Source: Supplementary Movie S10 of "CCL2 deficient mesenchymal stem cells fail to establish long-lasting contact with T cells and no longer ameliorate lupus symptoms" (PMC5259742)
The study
The authors ask how MSCs act on T cells from MRL.Fas lpr mice, which develop a lupus-like disease. They film the two cell types together and alter chemokines made by the MSCs.

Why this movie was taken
MSCs and T cells were mixed in one dish, in close proximity, so that directed migration was not needed. From the text, the MSCs here are mouse (Balb/c) bone marrow MSCs treated with siRNA against the chemokine CCL2; the file's own caption does not state this. Control MSCs were filmed separately. T cells come from MRL.Fas lpr spleen. MSCs were labelled with CMTMR (red) and T cells with CFSE (green), over phase contrast. Green lines are superimposed tracks made with Imaris software; the small green squares are probably tracked positions. Single panel. Dishes were preincubated for 1 h, then imaged every 2 min for 6 h; the clock is printed at lower left. Scale bar 30 µm.

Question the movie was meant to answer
How do T cells move around and contact MSCs with reduced CCL2, how often, and for how long?

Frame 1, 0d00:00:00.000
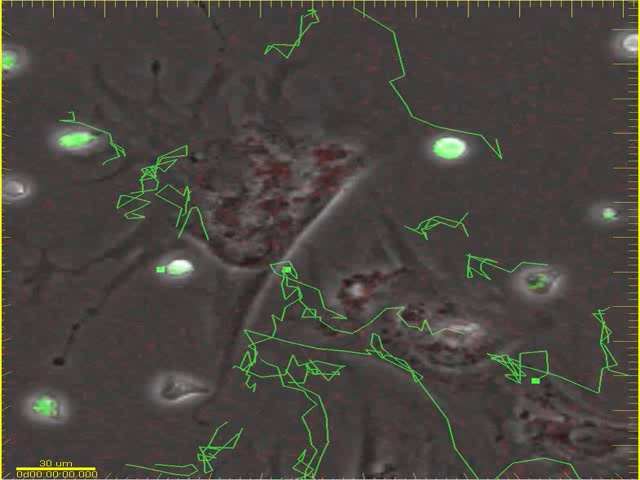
The system pairs stromal cells with the lymphocytes they can restrain. Bone marrow MSCs adhere, spread and secrete soluble factors. In other work, mouse MSCs suppress T cells largely through short-range mediators such as nitric oxide, which act only when T cells are close (PMC8167126), so a T cell must come near and stay there. CCL2, acting mainly through CCR2, is one cue that could draw T cells in and hold them. The MSCs here have had CCL2 reduced by siRNA, and because the cells start close together, the test is whether T cells still find them, how often, and for how long they stay.

After the 1 h preincubation, the MSCs are firmly spread: a broad central cell carries granular CMTMR, probably concentrated in vesicles around the nucleus, and others lie below it. One phase-bright cell, with little visible CFSE, already lies on the lower MSC. The other T cells, roughly 10 µm across, are mostly rounded and scattered over open substrate. One is elongated, suggesting polarisation for crawling, and another sits just beside the central MSC without clear contact with its body. Cells with patchy or no CFSE may be poorly labelled, unhealthy or another cell type. The tracks already drawn extend far from the visible cells, so they probably plot movement from the whole recording; neither motility nor contact duration can be judged yet.

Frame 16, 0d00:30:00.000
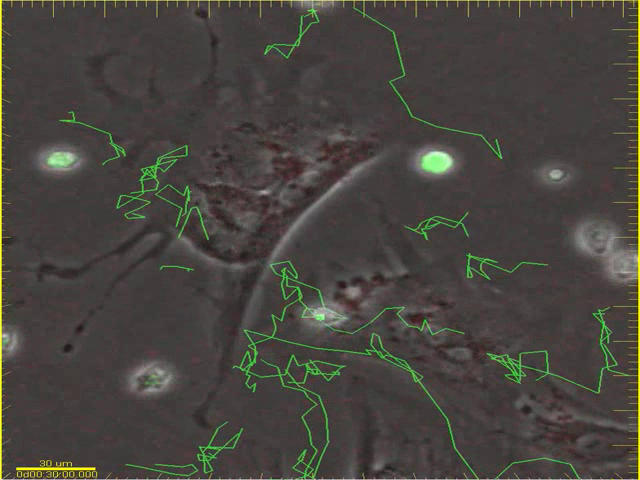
T cells are still finding and touching the CCL2-reduced MSCs, with two different outcomes. The T cell with faint CFSE that began on the lower MSC crawls about 57 µm along it in 30 min, roughly 2 µm/min, and never leaves it. It stays phase-bright, so it is probably on the MSC's upper surface, where moving adhesions could keep it close without halting it.

The T cell beside the central MSC lingers at its edge for at least 10 min, probably touching it at about 4 min, then moves some 65 µm away at about 3 µm/min. Weak retention after CCL2 loss could explain this, but so could ordinary wandering; the control movie is needed to tell. A round, bright T cell on open substrate barely moves, so motility varies among cells. A third, dimmer T cell loses its visible CFSE by about 0:22 while staying intact, so absence of visible CFSE does not mean a cell was never labelled.

The crawling cell follows a track drawn beforehand, supporting whole-recording plots, but the departing cell's track stops near the MSC, so tracks omit some movement.

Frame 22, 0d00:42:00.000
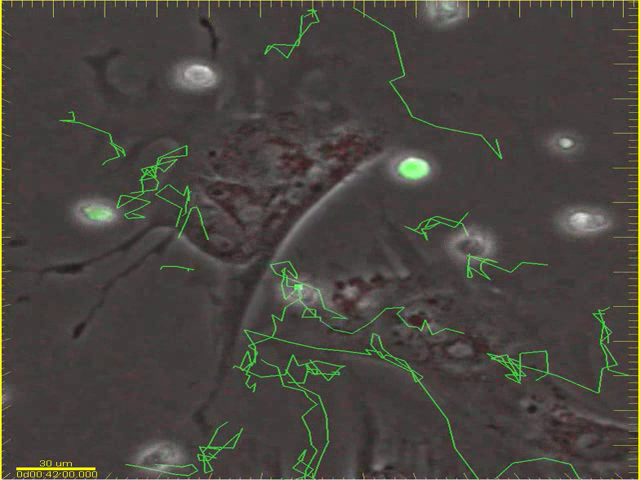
The T cell on the lower MSC stays engaged for at least 42 min in all, so strong CCL2 reduction, if achieved here, does not prevent prolonged contact. It slows sharply, hovering beside the MSC's granular centre for about 8 min, then moves roughly 13 µm toward the neighbouring MSC in 4 min. By 42 min it looks flatter and less phase-bright, probably spreading as its adhesion changes, though a focus shift could look similar.

Other cells approach without clear capture. A CFSE-labelled T cell left of the central MSC alternates between rounded and elongated, as expected for actin-driven crawling, and moves about 36 µm (3 µm/min) to end nearer that MSC. The bright, round T cell drifts about 9 µm to the MSC's tip; it shows no polarity, so passive drift is possible.

A cell without visible CFSE changes shape and travels about 45 µm toward the lower MSC, about 4 µm/min. Such active crawling makes dying cells an unlikely explanation for all cells lacking visible CFSE, and the untracked movers mean the tracks undersample encounters.

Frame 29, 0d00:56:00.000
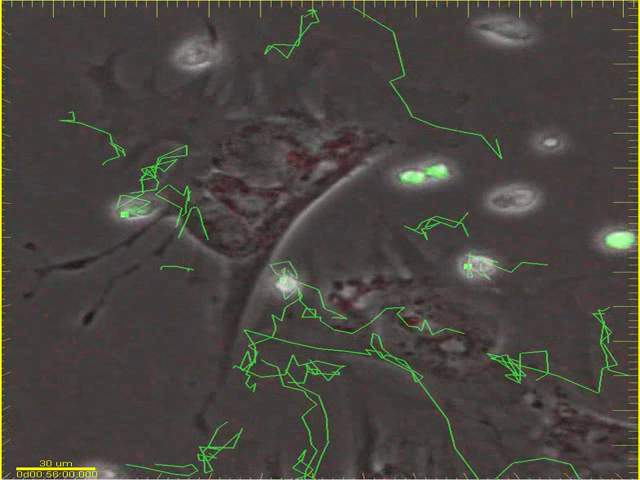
A T cell completes mitosis at the central MSC's tip. The rounded, CFSE-bright cell pinches into two similarly sized daughters between about 48 and 52 min, and they are still side by side at 56 min. Each is smaller than the parent and CFSE-bright, as expected when cytokinesis shares the dye; two overlapping cells separating is less likely. My earlier reading of it as a non-polar, possibly drifting cell probably missed mitotic rounding, when cells typically stop crawling. Proximity to this MSC therefore did not block a division already under way, though one event cannot measure suppression. One halving of CFSE cannot explain the cells without visible CFSE, whereas fading of a dim label could.

The T cell on the lower MSC rounds up and turns phase-bright again, so its flattening was transient. It moves toward the central MSC's edge, then hovers between the two, extending its close association to 56 min. The CFSE-labelled cell on the other side advances about 14 µm, probably touching the base of the central MSC's processes by 48 min and remaining there.

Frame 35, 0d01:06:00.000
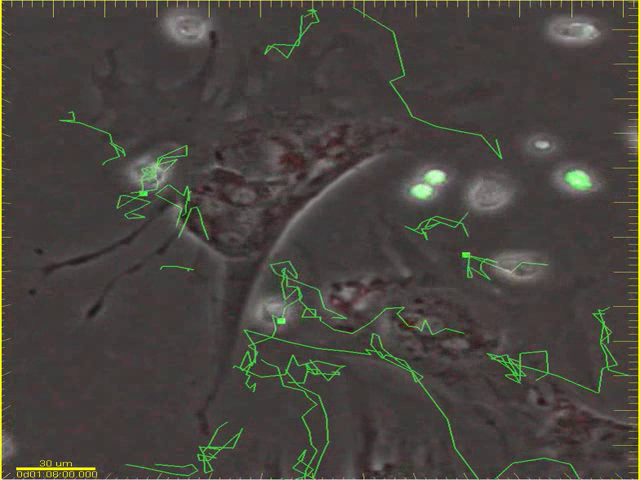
Two T cells keep probing MSC margins without leaving, so reduced CCL2, if effective here, does not prevent sustained association. The cell between the lower and central MSCs lingers, then slides about 16 µm along the gap while flattening and losing phase brightness. This second flattening supports adhesion cycling, though focus remains an alternative. The CFSE-labelled cell backs slightly off the base of the MSC's processes, then moves up its flank, staying close, though continuous contact is unclear.

Cells on open substrate show more varied motility. A tracked cell lingers, then elongates and covers roughly 18 µm in one 2 min step; its marker stays behind, so markers should not be used to time contacts. A bright CFSE cell crawls at about 3.5 µm/min on a path that brings it nearer the daughters, while a neighbour without visible CFSE contracts and re-spreads, consistent with actomyosin activity.

The new daughters pivot around each other but stay paired, perhaps still joined by a midbody, and have not begun crawling.

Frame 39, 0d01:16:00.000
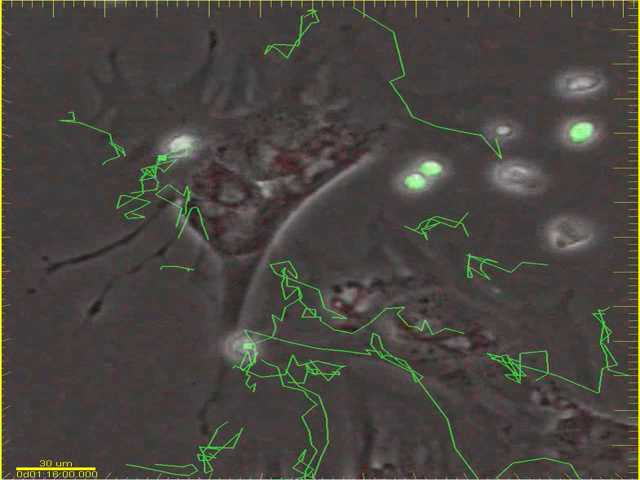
The T cell that had spent over an hour around the lower MSC now transfers to its neighbour. It slides about 24 µm down the gap and ends over the central MSC's tapering process, rounding and turning phase-bright again. Its long association is therefore successive contacts with two MSCs, and its repeated flattening and rounding fits cycles of adhesion and release better than one stable synapse. The other T cell pauses on the central MSC's flank, then moves about 18 µm along the margin and compacts, still apparently close to its edge.

T cells on open substrate are not drawn in. The CFSE-bright cell that was approaching the daughters turns away at roughly 3.5 µm/min, so that approach was probably chance. The tracked elongated cell moves farther from the MSCs and becomes rounder; its track ends while it is still visible, so track length underestimates its motility. The daughters remain paired some 24 min after cleavage.

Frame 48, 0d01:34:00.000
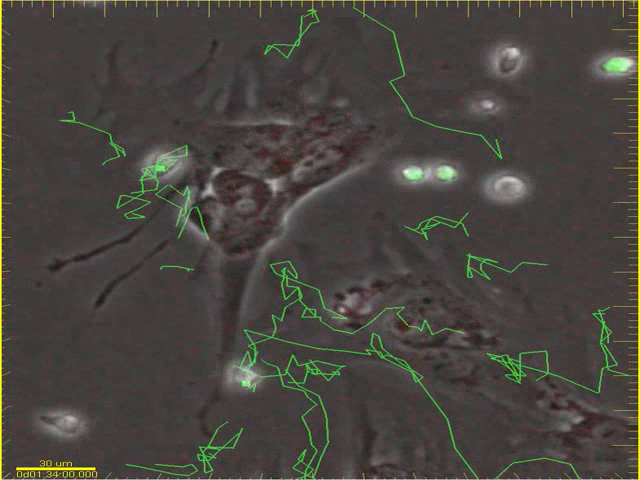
Both MSC-associated T cells remain engaged, showing confined searching rather than escape. The one that changed MSCs creeps about 18 µm down the central MSC's process, at about 1 µm/min. Its association with the two MSCs now totals about 94 min, so CCL2, if well depleted, is not essential for staying close. The flank T cell slides back about 13 µm within 4 min, then holds near the margin, fitting repeated local probing.

Away from the MSCs, a cell without visible CFSE covers over 40 µm in 4 min, briefly abuts the CFSE-bright T cell, and both then move apart. Another elongated cell without visible CFSE crawls toward the central MSC's process.

The daughters separate, draw together, then part again to about 12 µm. A midbody tether or weak adhesion could cause this; neither is resolved.

The central MSC's body now shows a sharper internal border and perhaps two nuclei. It may be two overlapping MSCs, though remodelling or focus could contribute, so "one MSC" is uncertain.

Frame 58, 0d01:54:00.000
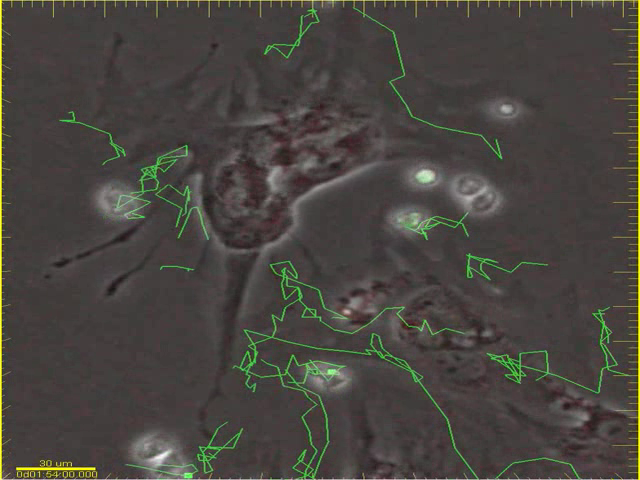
A second lymphoid-looking cell divides close to the CCL2-reduced MSCs. The large round cell without visible CFSE near the CFSE-labelled daughters shows a central bar, perhaps aligned chromosomes, then cleaves between about 1:44 and 1:48 into two similar, still paired cells. At least some cells lacking visible CFSE are therefore healthy and cycling; they could be T cells whose label has faded, but their type is not shown.

The older daughters pivot, then part to about 26 µm. One becomes irregular and shifts toward the lower MSC, apparently resuming spreading and crawling an hour after cleavage, while its sister stays round; any tether has probably gone.

Association now loosens. The T cell that changed MSCs flattens, then crawls about 32 µm off the central process, back over the lower MSC's thin margin, at roughly 1.6 µm/min. The flank T cell probes until about 1:48, then moves some 20 µm outward, near the base of the MSC's processes. Such partial release could reflect weaker retention or normal serial scanning; only the control movie can distinguish them.

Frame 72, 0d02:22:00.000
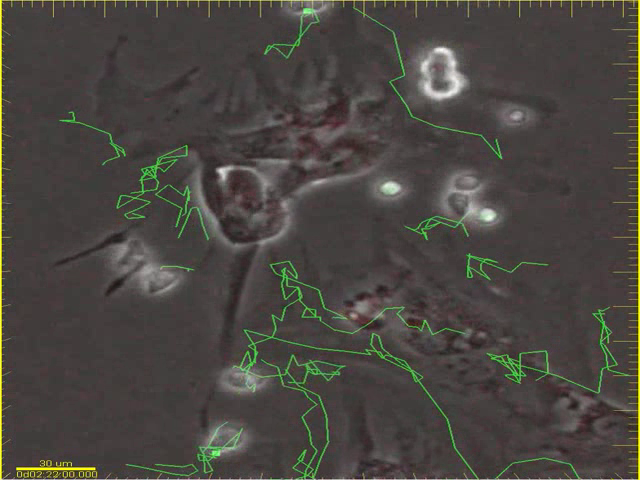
The system shows turnover of contacts: one T cell leaves while others arrive. The flank T cell's partial release becomes full departure; it crawls away past the MSC's side processes and reaches the field edge by about 2:12. In contrast, the T cell over the lower MSC lingers until about 2:12, then returns some 22 µm to the central process, so release there was reversible.

Two cells without visible CFSE reach the side processes, one covering roughly 90 µm in 18 min (about 5 µm/min). Another lingers near the central process's tip from about 2:04. If these are T cells, CCL2-reduced MSCs still receive new visitors, though chance encounters suffice to explain this.

The irregular CFSE daughter crawls about 26 µm in 10 min, then rounds and stops beside the still-paired daughters of the second division, so its motility was only a burst. A very bright, waisted body nearby could be a dividing cell or two adhering cells.

The central MSC's internal border sharpens further, strengthening the two-overlapping-cells reading.

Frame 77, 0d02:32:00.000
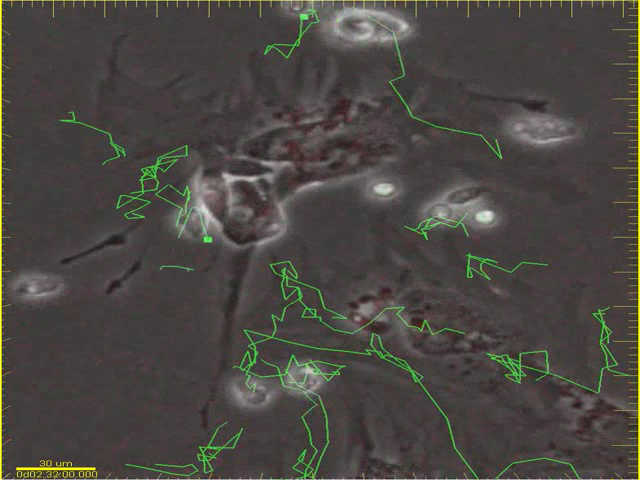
Contact turnover continues, and one of the two recent visitors advances to the central MSC. The pair at the side processes separates: one cell crawls about 39 µm outward, while the other reaches the MSC's flank by about 2:30 and stays pressed there at 2:32. This arrival shows that CCL2 reduction, if effective, does not abolish new contacts, though chance could bring it there. The analysis marker appearing beside this cell suggests that some cells without visible CFSE were counted as T cells.

By the central process, a second cell crawls up to the lingering T cell, touches it at about 2:26–2:28, then one of them moves onto the lower MSC's margin. Their identities could have swapped, so the original T cell's continuous association is no longer certain.

The very bright waisted body rotates, deforms and spreads without separating, making adhering motile cells likelier than division. One unlabelled daughter elongates, apparently repolarising some 45 min after cleavage; both CFSE daughters remain round. A large unlabelled newcomer meets, and may cover, a small round cell.

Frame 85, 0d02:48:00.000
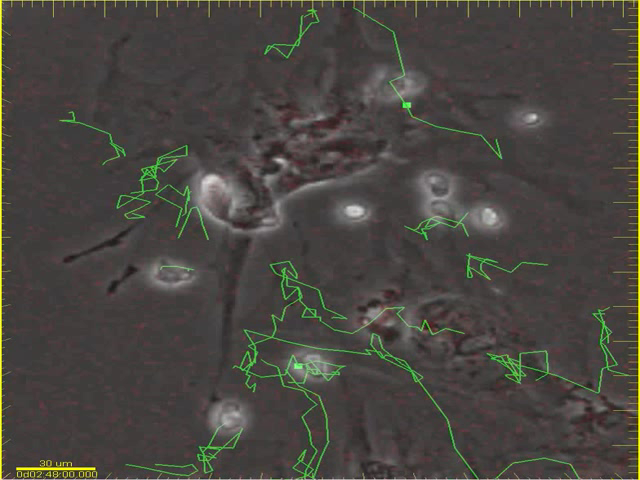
The lymphoid cells keep exchanging contacts while the central stromal pair remodels. The cell that reached the flank detaches between about 2:38 and 2:42 and crawls roughly 33 µm away, so that contact lasted only about 10 min. Meanwhile, the large newcomer slides off the small round cell, confirming overlap rather than loss or engulfment, and travels about 65 µm (4 µm/min) to the central MSC's upper margin. Arrival and departure therefore both persist after CCL2 reduction, if effective.

The two cells near the central process take different sites. One shuttles over about 10 µm on the lower MSC's margin, briefly compacting; the other moves roughly 17 µm to the process's tip and stays from about 2:38.

The resting CFSE daughter, still round and phase-bright, loses almost all visible CFSE over this interval, probably through bleaching. From here, lack of CFSE no longer argues against a T cell.

The central MSC's sharply bordered part contracts, and a CMTMR-tinted lobe becomes rounder and phase-bright. This suggests lost adhesion or raised actomyosin tension; stress or early mitotic rounding is possible. The elongated daughter of the second division rounds again beside its sister, so its repolarisation was transient.

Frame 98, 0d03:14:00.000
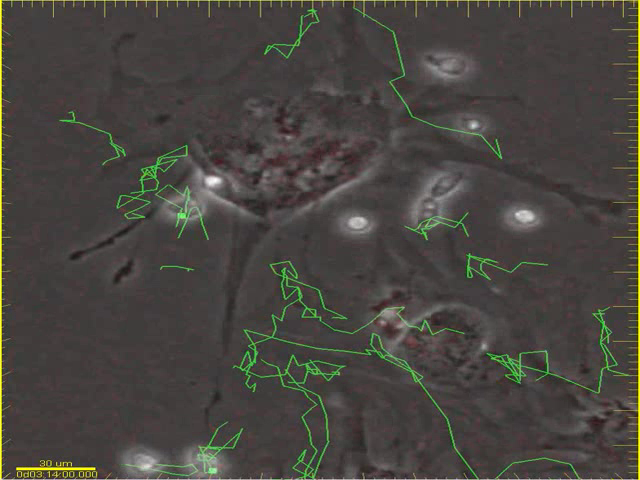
T cells still scan rather than settle: some leave while one returns. The cell that left the central MSC's flank crawls back after about 2:52, reaching the base of the side processes by 3:00 and lingering to 3:14, though firm contact is unclear. The cell on the lower MSC's margin covers about 29 µm in 8 min onto the central process. It then crawls down past the tip, following that site's earlier occupant, and the two touch below it at about 3:08. The large visitor is gone by 2:56, so its encounter was brief. Return without strong CCL2 (if depleted) could reflect other cues, or confined random walking.

The central MSC's rounded lobe shrinks to a small bright spot without producing daughters, making mitotic rounding unlikely. The body becomes one smooth-edged mass, so the two possible cells can no longer be separated by their borders. The lower MSC's granular body now also gains a sharp border, suggesting cortical contraction, although overlap is possible.

One CFSE-born daughter briefly elongates, moves about 19 µm, then rounds. The daughters of the second division elongate together, still paired nearly 90 min after cleavage.

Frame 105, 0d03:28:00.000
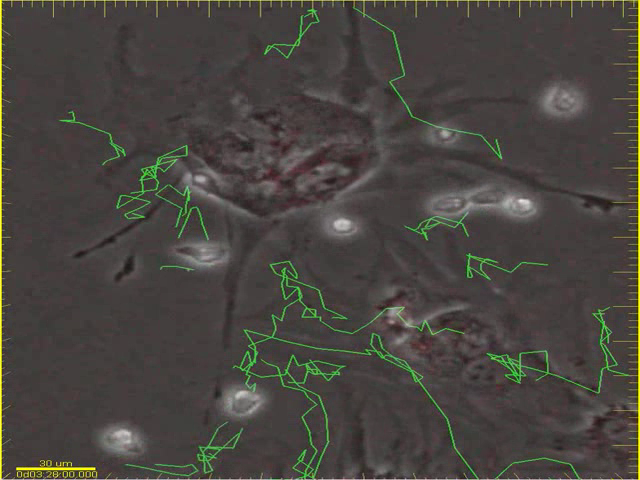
T cells remain mobile around the MSCs, and leaving does not mean losing them. The visitor at the base of the side processes crawls about 30 µm outward by 3:18, then turns, elongates and moves some 21 µm toward the central process. Its track ends near 3:16 while it is still crawling, so the track misses this return. The T cell below the process tip lingers, then climbs about 31 µm after 3:20, ending beside the process. Such reversals fit confined searching or residual attraction; the control movie is needed to tell them apart. A large cell without visible CFSE instead crawls 50 µm away (about 3.6 µm/min), then rounds.

The daughters of the second division pivot and line up, and by 3:26 one touches a round bright cell, probably a CFSE-born daughter. They are still paired about 100 min after cleavage, so lymphoid adhesion may compete with MSC contact.

The lower MSC's sharp border softens and its nucleoli show more clearly, favouring transient contraction followed by re-spreading, though focus could contribute. The central MSC's upper margin narrows into a more distinct process, suggesting continued remodelling.

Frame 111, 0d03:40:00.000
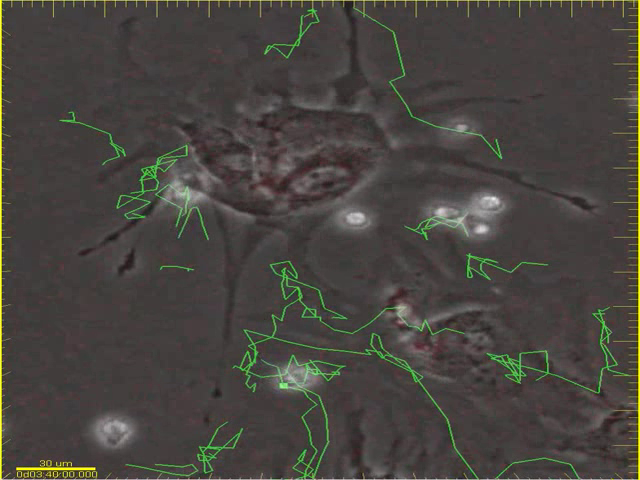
Both T cells that had reversed direction now regain MSC contact, which strengthens the confined-searching reading. The elongated one lingers until about 3:32, then crawls roughly 30 µm back to the base of the central MSC's side processes, at about 4 µm/min, and flattens against the margin by 3:38–3:40. The other hops about 12 µm by 3:30, then creeps some 20 µm from the central process onto the lower MSC's margin, where it stalls. So low CCL2, if achieved, still permits return; adhesion or other cues could suffice. A track marker joins the second cell only at 3:34, long after its visits began, so tracked contact times are probably too short.

By contrast, the large cell without visible CFSE crawls out of the field by 3:38. The lymphoid trio breaks its line and rounds into a loose triangle in which all three still touch or nearly touch, so the second pair of daughters has rearranged rather than clearly parted.

The central MSC's long side process shortens by about 10 µm. A large nucleus with several nucleoli stands out on one side, while a darker, separately bordered wedge lies beside it, again favouring two overlapping MSCs.

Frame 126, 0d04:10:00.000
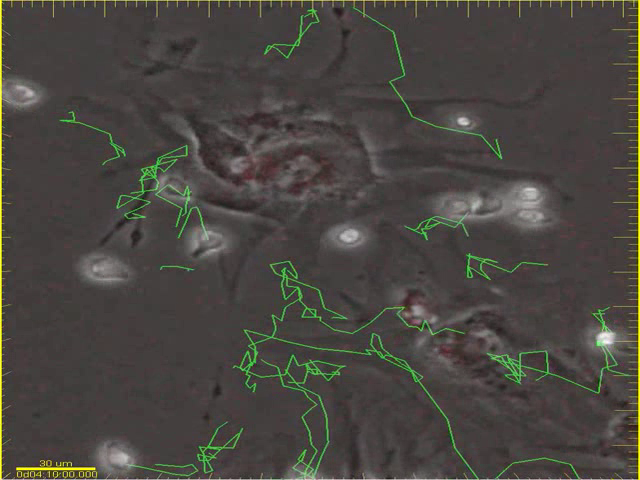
Contact with the CCL2-reduced MSCs keeps turning over. The T cell on the lower MSC's margin resumes crawling almost at once and reaches the field edge by about 3:56 (roughly 48 µm, 3 µm/min), so its stall was only a pause. The flank T cell rounds, then probably detaches after 3:50 and crawls some 50 µm away. At the lower MSC's far margin, another cell enters by 4:02 and stays nearby.

A newcomer with a dark protrusion covers nearly 120 µm in 28 min, fastest when far from the MSC (a 2 min step of about 25 µm). It brushes a round cell near 3:50, abuts the probable flank leaver near 4:04, then ends beside the central MSC's process base while the other moves away. Lymphoid contact thus looks brief here; the approach could reflect residual cues or chance.

The lymphoid trio becomes four cells when another cell crawls in from the field edge after about 4:00 and joins by 4:10, so no division is needed.

The central MSC's lower and side processes shorten and its upper one thins, consistent with actomyosin-driven retraction or weakened adhesion. This shrinks the surface available for contact, a possible confounder when contacts are counted.

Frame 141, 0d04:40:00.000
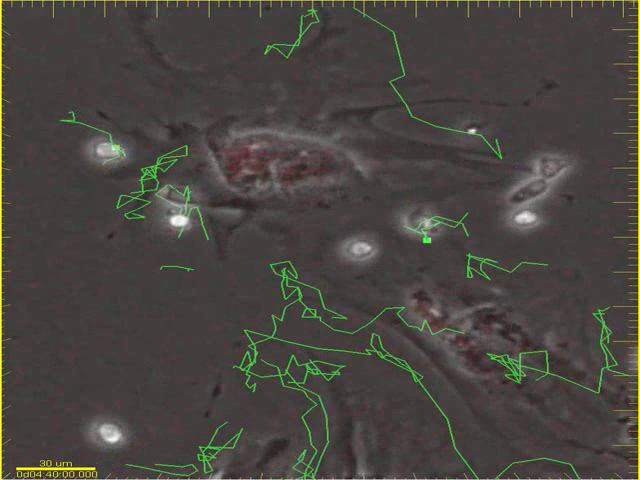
T-cell-sized visitors can still settle beside the central, CCL2-reduced MSC. The newcomer shifts to the base of the side processes by 4:16, then stays within a few µm until 4:40, compacting and turning phase-bright from about 4:20. It lingers much longer than its brush past other cells, though membrane contact is unresolved and poor health could also explain the stalling. A second cell crawls about 45 µm toward these processes by 4:30, then hovers nearby. Meanwhile the probable flank leaver exits the field after 4:20, at nearly 4 µm/min, and the cell at the lower MSC's far margin moves off and back until it leaves the field after 4:28.

One of the lymphoid quartet breaks away by 4:20 and shuttles between the MSCs. The other three pivot and stay close; two are elongated by 4:40, so their adhesion still permits polarisation.

The central MSC's CMTMR-labelled body compacts further, probably through actomyosin contraction, while the lower MSC's bright CMTMR lobe flattens, suggesting local re-spreading, although focus may contribute.

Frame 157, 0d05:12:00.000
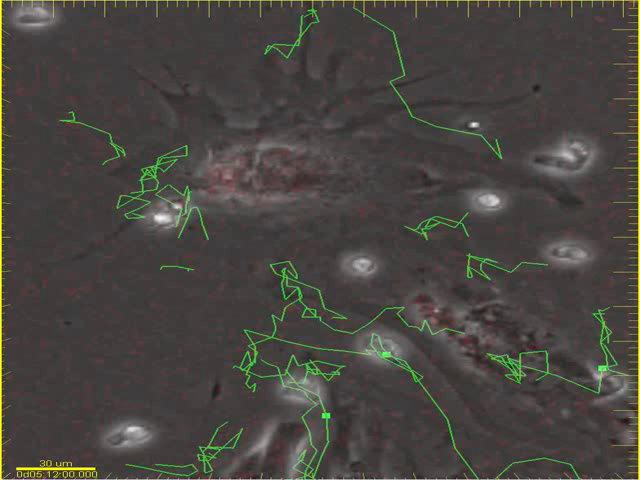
Fresh T cells reach the lower MSC while the central MSC extends new processes around a body that stays compact. Its CMTMR-labelled body has shrunk by over a third since about 4:10 and does not widen again, though its border blurs from about 4:50. Branched processes fan out from its upper margin by 5:12. Actin-driven protrusion with a still-contracted centre probably explains this; the outgrowth argues against simple irreversible collapse.

One tracked cell enters by 5:00, covers about 70 µm in 8 min (nearly 9 µm/min), then slows to under 2 µm/min along the lower MSC's margin. A second climbs from another MSC at the bottom of the field after 5:06. A third follows the field edge toward the lower MSC's far end at about 3 µm/min. Slowing at the margin suggests local adhesion, so arrest cues may persist if CCL2 is depleted.

At the central MSC, the compact newcomer stays within several µm of the process base, now nearly an hour, but the hovering cell moves off from about 4:46 and is gone by 4:56.

The shuttling cell joins the lymphoid trio in a four-cell chain by 4:56, then leaves by 5:02. The trio splits by 5:12 into a pair and a single round cell, so these attachments are also transient.

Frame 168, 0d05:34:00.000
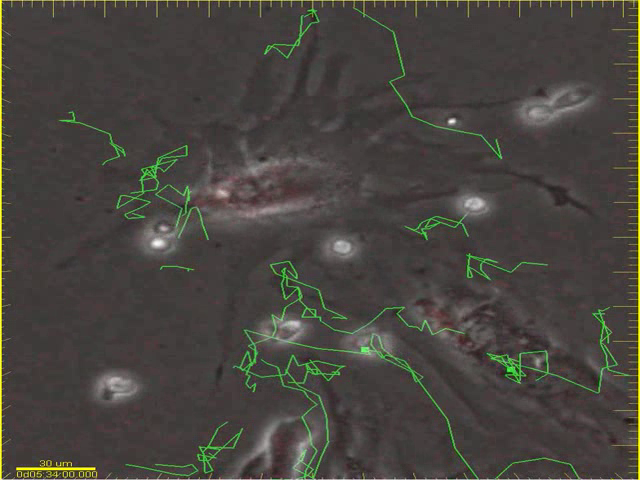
The CCL2-reduced MSCs still hold visitors, one by confined shuttling. The T cell at the lower MSC's margin moves about 29 µm along it until 5:26, then comes back by 5:34, never clearly leaving. This fits adhesion-guided crawling with repeated contact. The cell at the far end loses its phase brightness as it crosses onto the MSC body by 5:14–5:18 and its track then stays there; it may be flattened on the MSC or beneath it, but cannot be outlined. A third tracked cell crawls from the field's lower edge across the margin to near the central process, turns back after 5:22, and loses its marker while still moving, heading toward the first.

The central MSC's body stays compact and its lower edge sharpens from about 5:20. One side protrusion fades while the upper processes lengthen, so its surface is being redistributed rather than simply lost. Its compact visitor ends about 13 µm farther out, beside a small second body that could be an MSC remnant, a bleb or a neighbour.

Above the lower MSC, the two lymphoid cells left from the trio stay together as a stretched pair while moving away, as expected for adhering motile cells.

